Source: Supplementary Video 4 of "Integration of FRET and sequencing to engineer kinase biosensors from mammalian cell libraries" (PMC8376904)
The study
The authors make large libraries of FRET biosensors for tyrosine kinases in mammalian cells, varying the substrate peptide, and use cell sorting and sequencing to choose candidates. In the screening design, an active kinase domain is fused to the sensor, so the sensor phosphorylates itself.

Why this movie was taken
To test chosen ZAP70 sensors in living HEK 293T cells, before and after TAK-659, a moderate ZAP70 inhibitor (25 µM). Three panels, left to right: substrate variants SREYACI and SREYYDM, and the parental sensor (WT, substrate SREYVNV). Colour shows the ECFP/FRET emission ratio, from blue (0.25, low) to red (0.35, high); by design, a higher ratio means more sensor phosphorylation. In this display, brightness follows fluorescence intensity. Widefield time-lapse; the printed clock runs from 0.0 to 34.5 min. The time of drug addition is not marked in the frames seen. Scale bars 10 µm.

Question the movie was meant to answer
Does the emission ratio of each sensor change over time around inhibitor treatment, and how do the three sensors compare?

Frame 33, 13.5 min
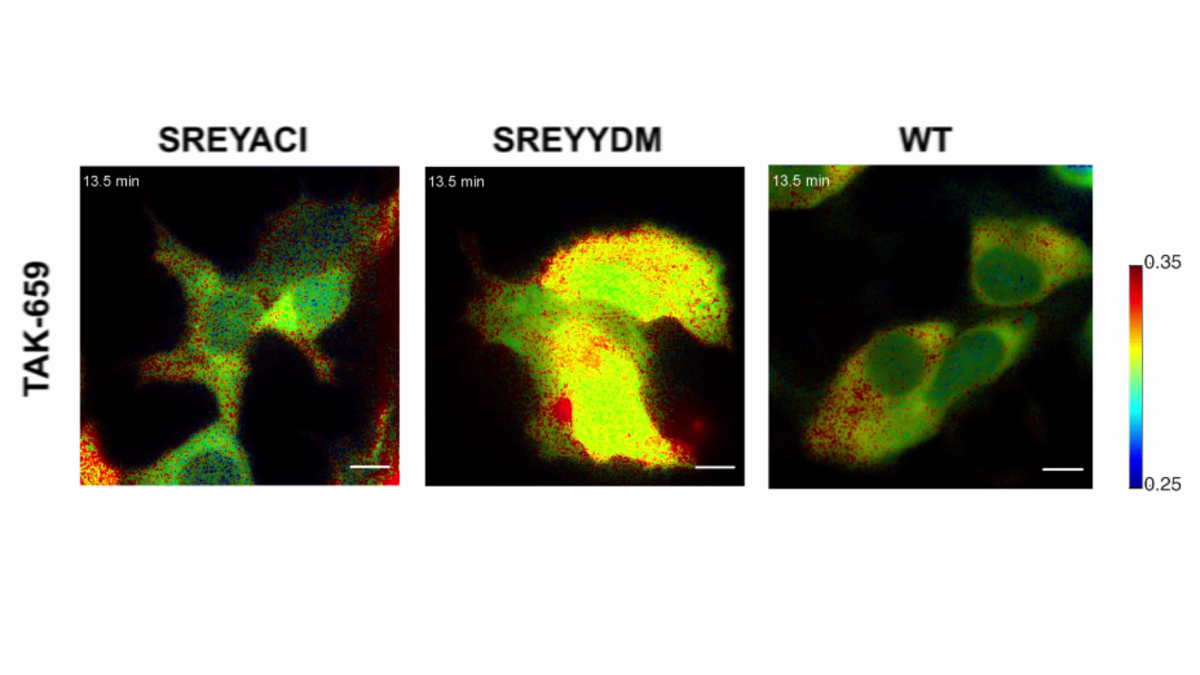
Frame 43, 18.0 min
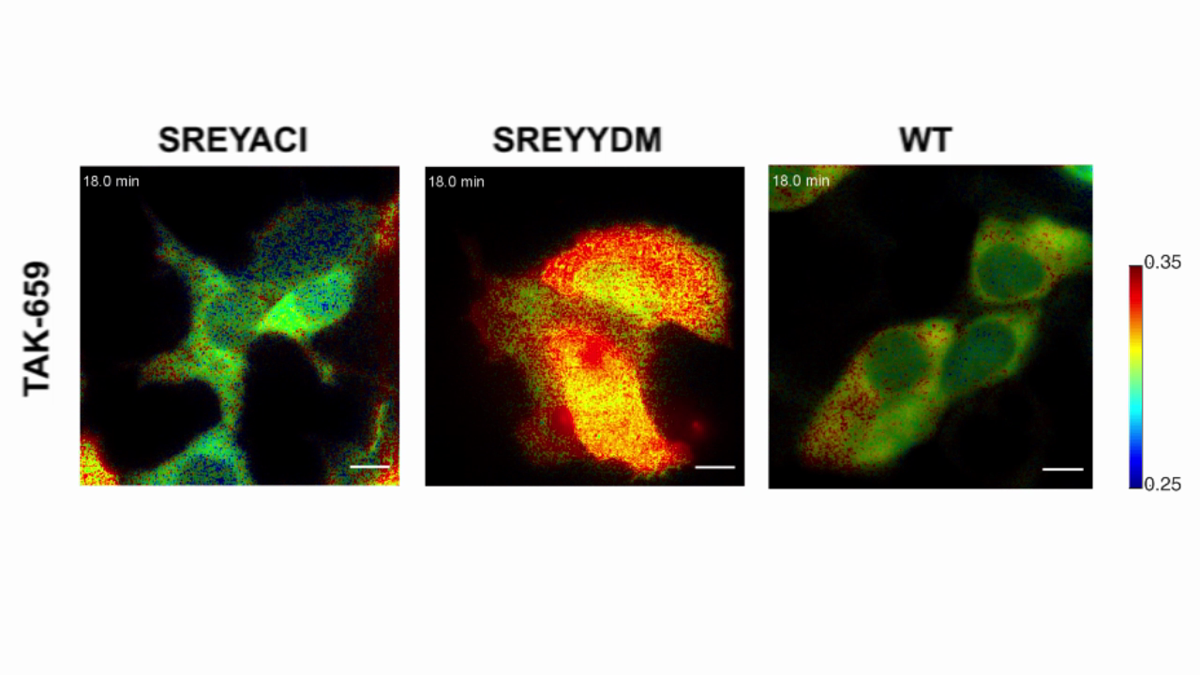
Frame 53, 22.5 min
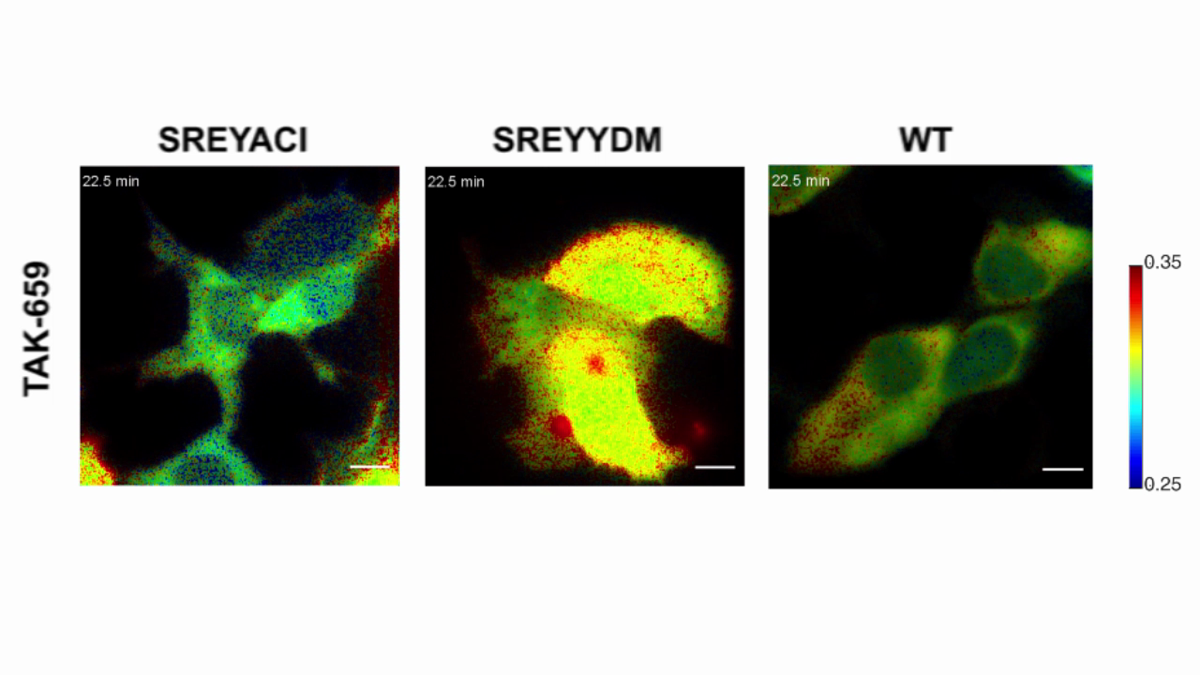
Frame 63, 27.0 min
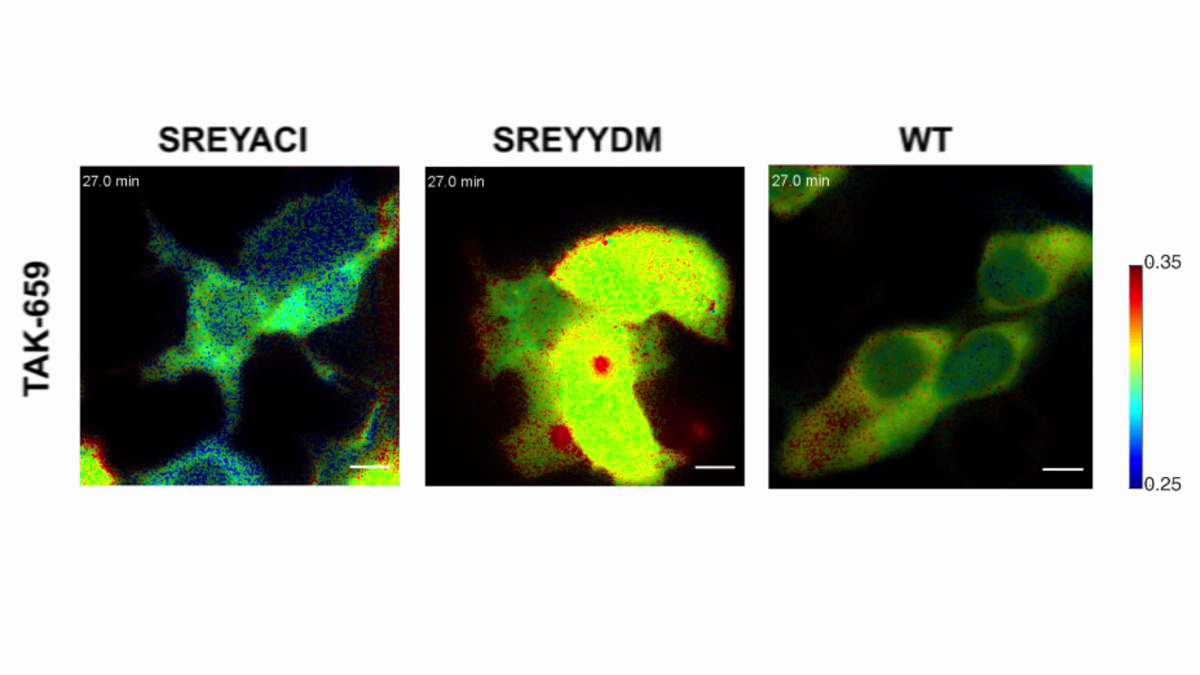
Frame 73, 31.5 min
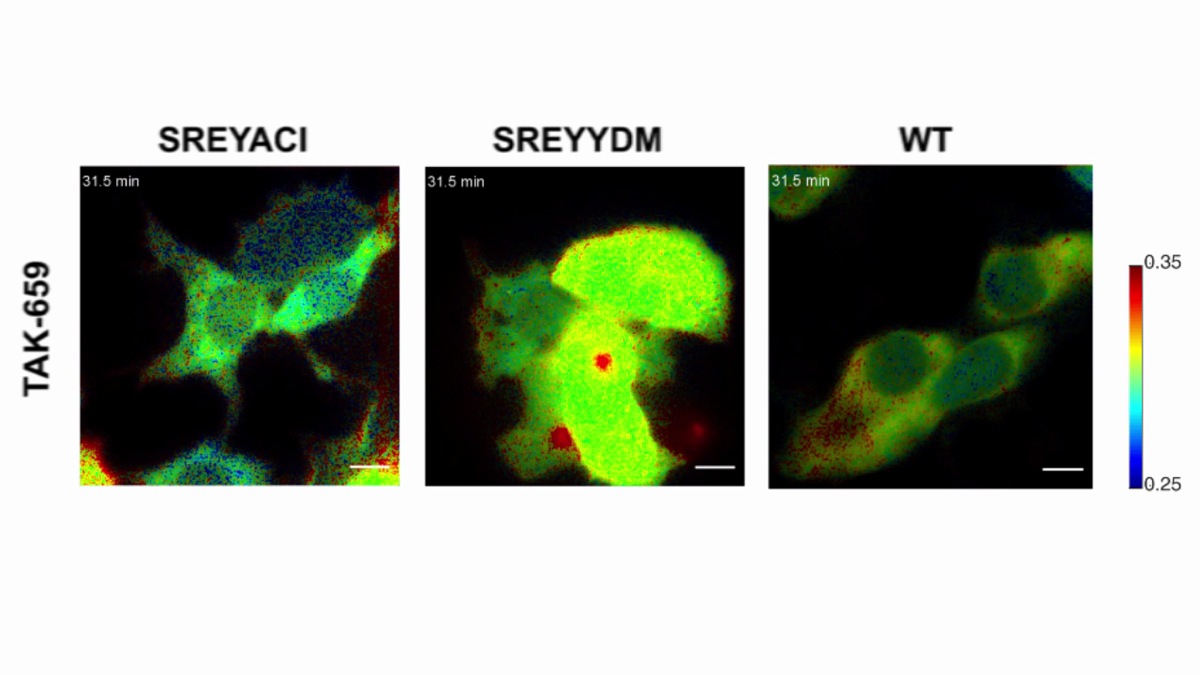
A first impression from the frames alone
A single high-ratio focus condenses beside the probable nucleus during inhibitor response. Seen: a faint high-ratio haze at 13.5 min becomes a broad patch by 15.0-18.0 min, then shrinks step by step to one compact spot at 22.5-27.0 min and persists to 34.5 min while the surrounding cytoplasm falls. Scattered high-ratio pixels already occupy this part of the cell at 9.0 min, so the spot may have a precursor. From about 22.5 min it barely moves. Established: aggresomes, lysosome clusters and Golgi gather near the centrosome, and acidic compartments can quench YFP-type acceptors, which raises ECFP/FRET without phosphorylation. Inference: sensor may be gathered into a protected or acidic compartment, or inhibitor-bound kinase fusion may be aggregating. Alternative: an object above or below the cell comes into focus, since field sharpness changes over the same interval.

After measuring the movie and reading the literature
Red dot is probably debris, not new condensation
A small spot of abnormally high sensor signal really does appear in one cell, but whether it forms there cannot be shown from this movie, and the authors told reviewers that such dots are rare and possibly sensor aggregated in debris stuck to the cell.

The tests that would decide this, a z-stack, a transmitted-light image of this field, the raw channels and a vehicle control, are not available. What follows is one spot in one of two bright SREYYDM cells.

The spot is real. From 25.5 min to the end its core stays near the top of the colour scale (0.347-0.349), with cytoplasm near 0.32 around it, and it hardly moves. Before 9 min the cell is saturated red and would hide it. At 10.5-12 min the cell is no longer saturated and no spot can be measured.

The condensation is not secure. At 15-18 min, when the haze appears, the upper bright cell also rises by about 0.01 and its edge softens, which suggests optics rather than local biology (inference). With a fixed colour cut the patch drops in one step, 873 to 183 pixels, as the surroundings fall away from the cut. Against local background, the half-width has no trend after 19.5 min.

A direct focus test was mixed. Spot contrast follows fine detail in a neighbouring cell (rho 0.88), but follows time more closely (0.96). Edge sharpness loses its correlation once 9-12 min is included, and a second red object at the cell's edge does not track the spot in size after 21 min. So a change of focus is plausible, not shown, and a body that arrived or formed after drug remains possible.

Video 7 supplies one comparable dot. It is there before any drug, in a dish treated with another inhibitor, and spreads and tightens as the field blurs and clears by eye. So such a dot needs no drug. Videos 1-3 show no persistent dot. Fig. 6f, the same experiment as Video 7, already shows red areas at time zero.

The source's peer-review file names the object. A reviewer asked what the "disturbing high FRET ratio dot" in the SREYYDM cell was. The authors found such dots in 2 cells in 21 imaging positions, and proposed sensor aggregated in debris attached to the cell surface, showing a round refractile body at a similar red area elsewhere. Published Fig. 3f has no SREYYDM row. Their "did not change during imaging" does not match a spot undetected at 10.5-12 min, and their example is another, larger object, so their explanation is likely but untested for this cell.

I therefore keep the spot, reject condensation as shown, and leave its nature open with debris or aggregate as the favourite (about 70%). The practical lesson is small: exclude such spots from ratio measurements.

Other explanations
1. New intracellular aggregate forming after drug, about 12%. For: undetected at 10.5-12 min, contrast rises with time (rho 0.96), then stays in place. Against: no width trend after 19.5 min, shared rise in the other cell at 15-18 min, 1 cell only, similar dot before drug in Video 7.
2. Sensor in an acidic compartment (lysosome or perinuclear cluster) with quenched acceptor, about 10%. For: would raise ECFP/FRET without phosphorylation (established chemistry). Against: no acceptor or pH data; no equivalent in the other bright cell.
3. Protected, still-phosphorylated sensor, about 3%. Cannot be separated from 1 or 2, because the ratio is clipped and raw channels are absent.
4. Saturation or misregistration in a thick bright cell, about 5%. For: displayed intensity is clipped here. Against: compact, stationary, absent from the equally bright upper cell. The spot's lower displayed intensity (231 against 255) is not evidence: the red end of the colour map is itself darker.

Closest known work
PMC8376904 (source; opened at passages, with its Peer Review File): the nearest. Same sensor and panel, very probably the same dot, with a debris/aggregate explanation. Left as new: only that this dot is undetected at 10.5-12 min and seen later, in 1 cell, with an optical confound.
PMC12676226 (opened at passages): a FRET crowding sensor fused to aggregation-prone repeats changes its FRET in aggregates. Same: aggregation can alter a FRET readout. Differs: FRET rises there (opposite direction to high ECFP/FRET), no kinase sensor or inhibitor.
PMC8471286 (not opened; abstract): YFP-based FRET sensors are pH sensitive and artefact prone; bears on rival 2.
PMC9941493 (not opened; abstract): uneven autofluorescence biases microscopy FRET; a general match only.

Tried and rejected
Masking by saturation as the whole story: rejected, no dot is measurable at 10.5-12 min. Focus as a proven cause: not accepted, the correlations are mixed. Claim that the second object sharpens on the same schedule: narrowed to the 19.5-21 min drop, since areas do not correlate afterwards. Dim spot as proof of quenching: a colour-map effect. Peak search before 13.5 min and speck tracking before 24 min: locked onto the box edge, discarded. Scale-bar readout of 65 px ran to the crop edge and was not used. Integrated ratio excess not used: clipped and non-additive; it is higher at 15-19.5 min (24.8-27.2) than later (7.7-17.2), so it gives no sign of accumulation either. Video 7 Laplacian sharpness (22.8-25.1) did not register the blur seen by eye. Spot detector also gives scattered small hits in the main movie and Video 7, so it is only a screen. Literature searches found no drug-induced focus of this sensor.

